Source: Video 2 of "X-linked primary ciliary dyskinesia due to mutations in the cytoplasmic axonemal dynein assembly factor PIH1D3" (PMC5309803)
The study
The authors look for genes behind unexplained primary ciliary dyskinesia (PCD), an inherited disorder of motile cilia, in patients and families. They ask what the gene PIH1D3 does in cilia, using patient respiratory cells, cultured human cells and zebrafish.

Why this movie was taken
It is one of two healthy-control recordings (this one a side view, the other a top view) made for comparison with respiratory cilia of people carrying PIH1D3 variants. It was filmed by high-speed video microscopy (written "HSVM" in the caption). The sample is human ciliated respiratory epithelium from a control without PCD; the paper's other patient and control airway cells came from nasal brushings, but the source of this particular sample is not stated. Single greyscale panel with no fluorescent marker or colour code visible. The caption gives no frame rate, playback speed or scale, and no clock or scale bar is visible in the frames supplied, so real timing and size are unknown.

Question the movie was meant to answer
What does the motion, if any, of cilia on healthy control respiratory epithelium look like when seen from the side?

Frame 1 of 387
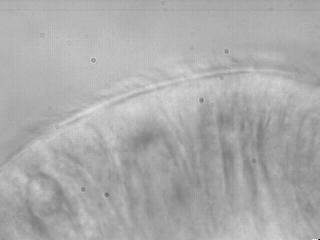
This strip of healthy airway epithelium is built to move fluid: tall columnar cells stand side by side, and the ciliated ones carry motile cilia on their apical surface. In this unlabelled edge-on view, the cell bodies appear as long streaks running down from a sharp, continuous apical border, and a faint fringe of cilia projects from that border into the medium. The rounded outline deeper in the tissue is probably a nucleus or a swollen cell.

Each airway cilium normally has a 9+2 axoneme, in which dynein arms use ATP to slide neighbouring microtubule doublets. Structural links turn that sliding into bending, giving a fast effective stroke and a curled recovery stroke. Neighbouring cilia, coupled through the fluid, beat slightly out of phase, and this drives mucus clearance. Dynein arms are pre-assembled in the cytoplasm, and PIH-domain proteins are known to help in other organisms, so a PIH1D3 defect could plausibly impair beating. This control sets the normal reference for the patients' cilia.

Here the epithelium looks intact, and the cilia form a low, slanted, blurred fringe along much of the border. The blur could reflect beating or overlapping, out-of-focus cilia; one frame cannot show motion, so later frames must decide.

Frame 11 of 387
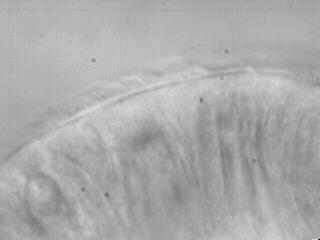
The cilia are beating, which settles the question left open by the first frame. Along the rising flank the fringe lifts away from the apical border and gathers into distinct bent tufts with hooked tips. Near the crest, cilia change from a diffuse fringe into a denser, flatter bundle lying close to the surface. The border and cell streaks beneath barely move, so the cilia themselves are bending and the tissue is not drifting.

The change builds progressively from frame to frame, as expected if dynein-driven doublet sliding is sending bends along the axonemes. Neighbouring stretches hold different postures at the same moment, which fits phase-shifted, metachronal beating, though a travelling wave is not yet shown. The fringe has not clearly returned to its starting shape, so this is probably part of a beat, and I can't yet tell effective from recovery stroke. The fixed specks are probably on the optics, so they say nothing about fluid flow.

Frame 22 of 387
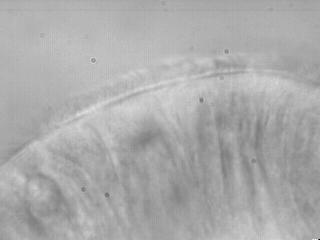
The cilia are now straightening up from their low, folded posture, so the same axonemes that lay close to the cells are swinging through another part of their bend cycle. Near the crest, the flattened bundle peels off the apical border, its edge steepens, and by the end the cilia form a taller fringe with its tips well clear of the cells. Along the rising flank, the hooked tufts open into a more even, more erect fringe. The cell bodies and border hold still.

The gradual unfolding of bent cilia fits the later part of a recovery stroke, in which dynein activity switching between sets of doublets would move the bend toward the tip and leave the cilium upright for its next effective stroke. This is a guess, since no fast sweep marks the effective stroke. Broad stretches rise together, suggesting local coordination, but a travelling wave and a completed cycle remain unproven.

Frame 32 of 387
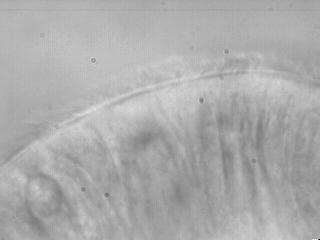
The cilia are now at clearly different stages of the beat along the epithelium. On the lower flank, the upright fringe tips over down the slope until its shafts lie as fine, nearly straight streaks close to the apical border. Farther up, the cilia still stand as a tall, diffuse fringe. At the crest, the dense bundle opens into separate slanted shafts, and its tips reach farther along the border, away from the flank.

This spread of postures strengthens the case for metachronal beating: each axoneme runs its own dynein-driven cycle, while fluid forces probably hold neighbours at small phase offsets so they don't obstruct one another. I can't yet follow one crest of activity travelling from cell to cell.

The straight, leaning shafts on the flank could be cilia finishing an effective stroke or poised before one; a fast sweep would decide. The cell bodies stay in place, so the bending belongs to the cilia.

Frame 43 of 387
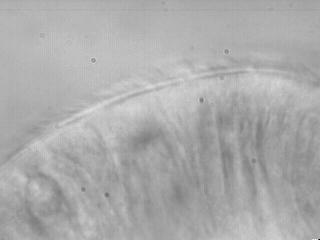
The leaning posture has now spread through the ciliated cells from the flank to the crest. The mid-flank cilia, which had begun to tip over, resolve into fine, slanted shafts with tips pointing down the slope, much as the lower-flank cilia did earlier. Higher up, the fringe breaks into separate leaning tufts. At the crest, the standing, separate shafts reverse at about frame 32, swing down the slope and pack low against the apical border by the end.

This ordered delay is the best evidence so far for a travelling metachronal wave: neighbours enter the same dynein-driven phase one after another, with the crest turning about 14 frames after the lower flank, probably because each moves the fluid around the next. One passage doesn't prove a repeating wave, and cilia moving in and out of focus could sharpen some shafts.

The crest sweep starts briskly and slows as the cilia near the cells, a first hint of an effective stroke down the flank, but one sweep is not enough to assign it. The underlying cell bodies stay nearly still.

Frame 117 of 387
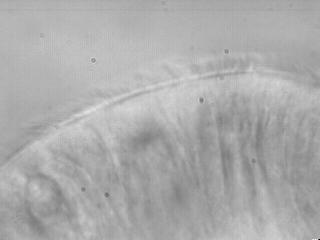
The cilia are repeating their beat, so the postures in the earlier notes were stages of one cycle, and the missing return is now seen. At the crest, upright slanted shafts lean over, pack into a dense bundle against the apical border, then peel away and open into the same separate shafts about 41 frames later. Each axoneme's dyneins are probably switching sides in a regular rhythm.

The flank stands up while the crest bundle is still lifting, and the crest turns down the slope about 11 frames, or a quarter of a beat, after the lower flank in both beats. The delay therefore repeats, which makes a travelling metachronal wave from flank to crest the likely reading, although the direction of fluid flow stays unknown. The swing down the slope is only slightly shorter than the return, so the effective stroke is unassigned.

If recorded at about 500 frames per second, as is common in HSVM, this would be roughly 12 beats per second, close to the means of 10 to 13 reported for healthy nasal cilia [PMC7545929], but that rate is a guess. The cell bodies and border are unchanged, so the epithelium remains intact and beating.

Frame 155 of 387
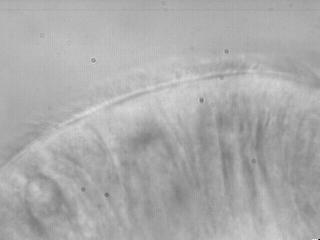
The cilia run through almost another full beat in the same order, so the epithelium is in a steady beating state rather than changing. At the crest, leaning shafts fold into a dense bundle against the apical border, peel away as bent tufts, then stand up and separate again. The current arrangement, with lower-flank shafts leaning, mid-flank cilia upright and diffuse, and crest shafts slanted, closely matches the one about three beats earlier. This steady rhythm implies that ATP supply and dynein control are holding up, and the repeated stagger further supports metachronal coordination.

The shafts lean down the slope while fairly straight and return low and bent. That tentatively suggests an effective stroke down the flank followed by a recovery stroke close to the cells. If so, with leaning spreading toward the crest, the wave would run against the stroke. That is the textbook picture for airways, although direct measurements in the tracheas of six animal species found waves running with mucus transport instead [PMC8827335]. No moving particle confirms the stroke here. The cell bodies and border remain unchanged.

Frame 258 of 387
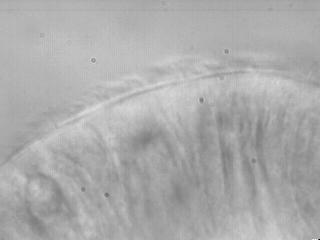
The flank cilia keep beating at an unchanged rhythm, so most of the healthy epithelium is holding a stable working state. A full beat there again takes about 41 frames. The flank cilia now form low, hooked tufts rather than the diffuse, upright fringe seen before, but this is only a different phase: they held the same hooked posture one beat earlier, then rose, leaned and folded down again.

Such repeatability probably reflects dyneins still switching reliably between opposing doublets, with enough ATP, and axonemal links returning each bend to the same path. Lower-flank shafts also lean while higher cilia are still upright in each beat, so metachronal coordination persists.

The crest is less orderly. Its outermost cilia, farthest from the flank, swing with only about half their earlier strength and no longer pack cleanly with their inner neighbours, which keep most of theirs. They may have slipped out of phase with one another, or cilia at another depth may overlap them; one viewing plane can't separate these.

Mid-flank cilia spend about 18 frames swinging down the slope and 23 returning, which hints at unequal strokes, but their direction remains tentative. The cell bodies and apical border remain intact, with no sign of detachment.

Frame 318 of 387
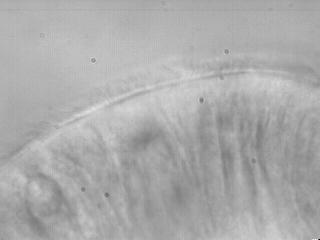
The epithelium's working state hasn't changed: its cilia have completed about one and a half more beats through the same postures, with a full cycle on the flank still taking about 40 frames. The mid-flank cilia have gone from low, hooked tufts to a taller, diffuse fringe, and the crest cilia now stand as separate shafts. Both are phases already seen, so this is not a change in ciliary function. The outer crest cilia still swing weakly and overlap their neighbours.

The latest beat modestly supports unequal strokes. Crest cilia lean down the flank and pack against the border in roughly 14 frames, but take about 26 to lift and separate again. In other airway cilia a quicker effective stroke alternates with a slower, bent recovery stroke, so the effective stroke probably points down the flank, though no moving particle confirms fluid transport.

The flank again stands up slightly before the crest, so the phase stagger persists. The intact border and nearly still cell bodies show that this repeated bending isn't visibly disturbing the epithelium.

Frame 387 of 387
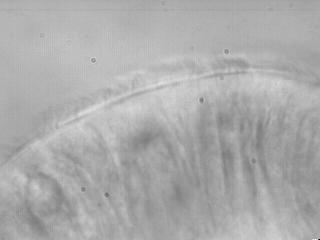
The epithelium ends the recording still beating steadily. Its cilia have gone through just over one and a half more cycles, with one beat taking about 41 frames on the flank and 43 at the crest, so the current postures closely match those one beat ago. The outer crest cilia swing more strongly again and pack into a dense, continuous bundle, so their weaker, overlapping phase was temporary.

The last beats add evidence on direction. Standing crest cilia swing their tips down the flank and fold low onto the apical border within about 12 frames, reversing after about 17. The dense bundle then shifts back away from the flank while still low, and only afterwards rises. In the complete beat before this, the return took about 25 frames. A quicker, extended sweep followed by a slower return near the cells fits an effective stroke down the flank, with dyneins on opposite sides of the axoneme probably driving the two halves.

Leaning again starts on the lower flank and reaches the crest about 11 frames later, so if that stroke is right, the wave runs against it (antiplectic).

No tracked particle shows flow, but this coordinated, two-phase beat in an intact epithelium is the healthy reference for judging PIH1D3-variant cilia.

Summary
Ciliated columnar cells of the airway move fluid by bending hundreds of apical cilia in rhythm. In each axoneme, dyneins slide microtubule doublets, and structural links convert the sliding into bends.

In this control, the cilia beat throughout. Those near the crest fold toward the apical border, rise, separate and fold again. One beat takes about 41 frames and the recording covers roughly nine and a half. If recorded at 500 frames per second, this would be about 12 Hz, but the frame rate is unknown.

In every beat, the turn to down-slope leaning starts on the lower flank and reaches the crest about 10 frames later, a quarter of a cycle, so a metachronal wave travels repeatedly from flank to crest. The cell bodies and border shift by only about a pixel, far less than the cilia swing. Rhythm and reach hold steady on the flank. The outermost crest cilia swing about half as strongly between roughly frames 165 and 330, then largely recover.

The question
Seen from the side, healthy cilia show continuous, rhythmic, wide bending, with phase offsets along the epithelium. The movie answers this clearly for motion and regularity; frames 1, 22, 117 and 258 show different stages.

It answers only partly for waveform and direction. Averaged along the border, the swing down the flank lasts about 19 frames and the return 22. Near the crest the swing down also starts faster, and the shafts are straighter going down than coming back. This modest asymmetry favours an effective stroke down the flank, against the wave (antiplectic), but no particle shows flow, so both remain unproven. Antiplectic airway waves are the accepted picture, yet tracheas of six animal species showed waves running with transport [PMC8827335].

This movie alone can't show how PIH1D3 variants alter beating. The paper's patient side view labelled PCD392 gives the contrast: its cilia stand out from the cells and show no beat once whole-tissue movement is removed.

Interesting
1. Flank and crest cilia share nearly one frequency. All flank stretches agree within about 1%, and the crest completes the same nine beats, although the lower flank's lead shrinks from about 12 to 7 frames. Fluid coupling could explain this. I'm confident of the flank locking but not the cause. Phase maps in media of different viscosity would test it.

2. Cilia bend as tufts (frame 258), perhaps because cilia on one cell move together, or because mucus tethers neighbours. I'm confident of the grouping but unsure why it occurs. Labelling cell borders and washing out mucus during imaging would separate these.

3. Crest cilia return as a compact bundle yet stand as separate shafts (frame 117), and the bundle loosens for several beats before re-forming by the end. Recovery may pack axonemes close to the cells, reducing drag, with neighbours briefly slipping out of phase, or cilia at different depths may overlap along the line of sight. My confidence is low. Tracking single cilia alongside beads, at a known frame rate and from both side and top, would test this and assign the strokes.

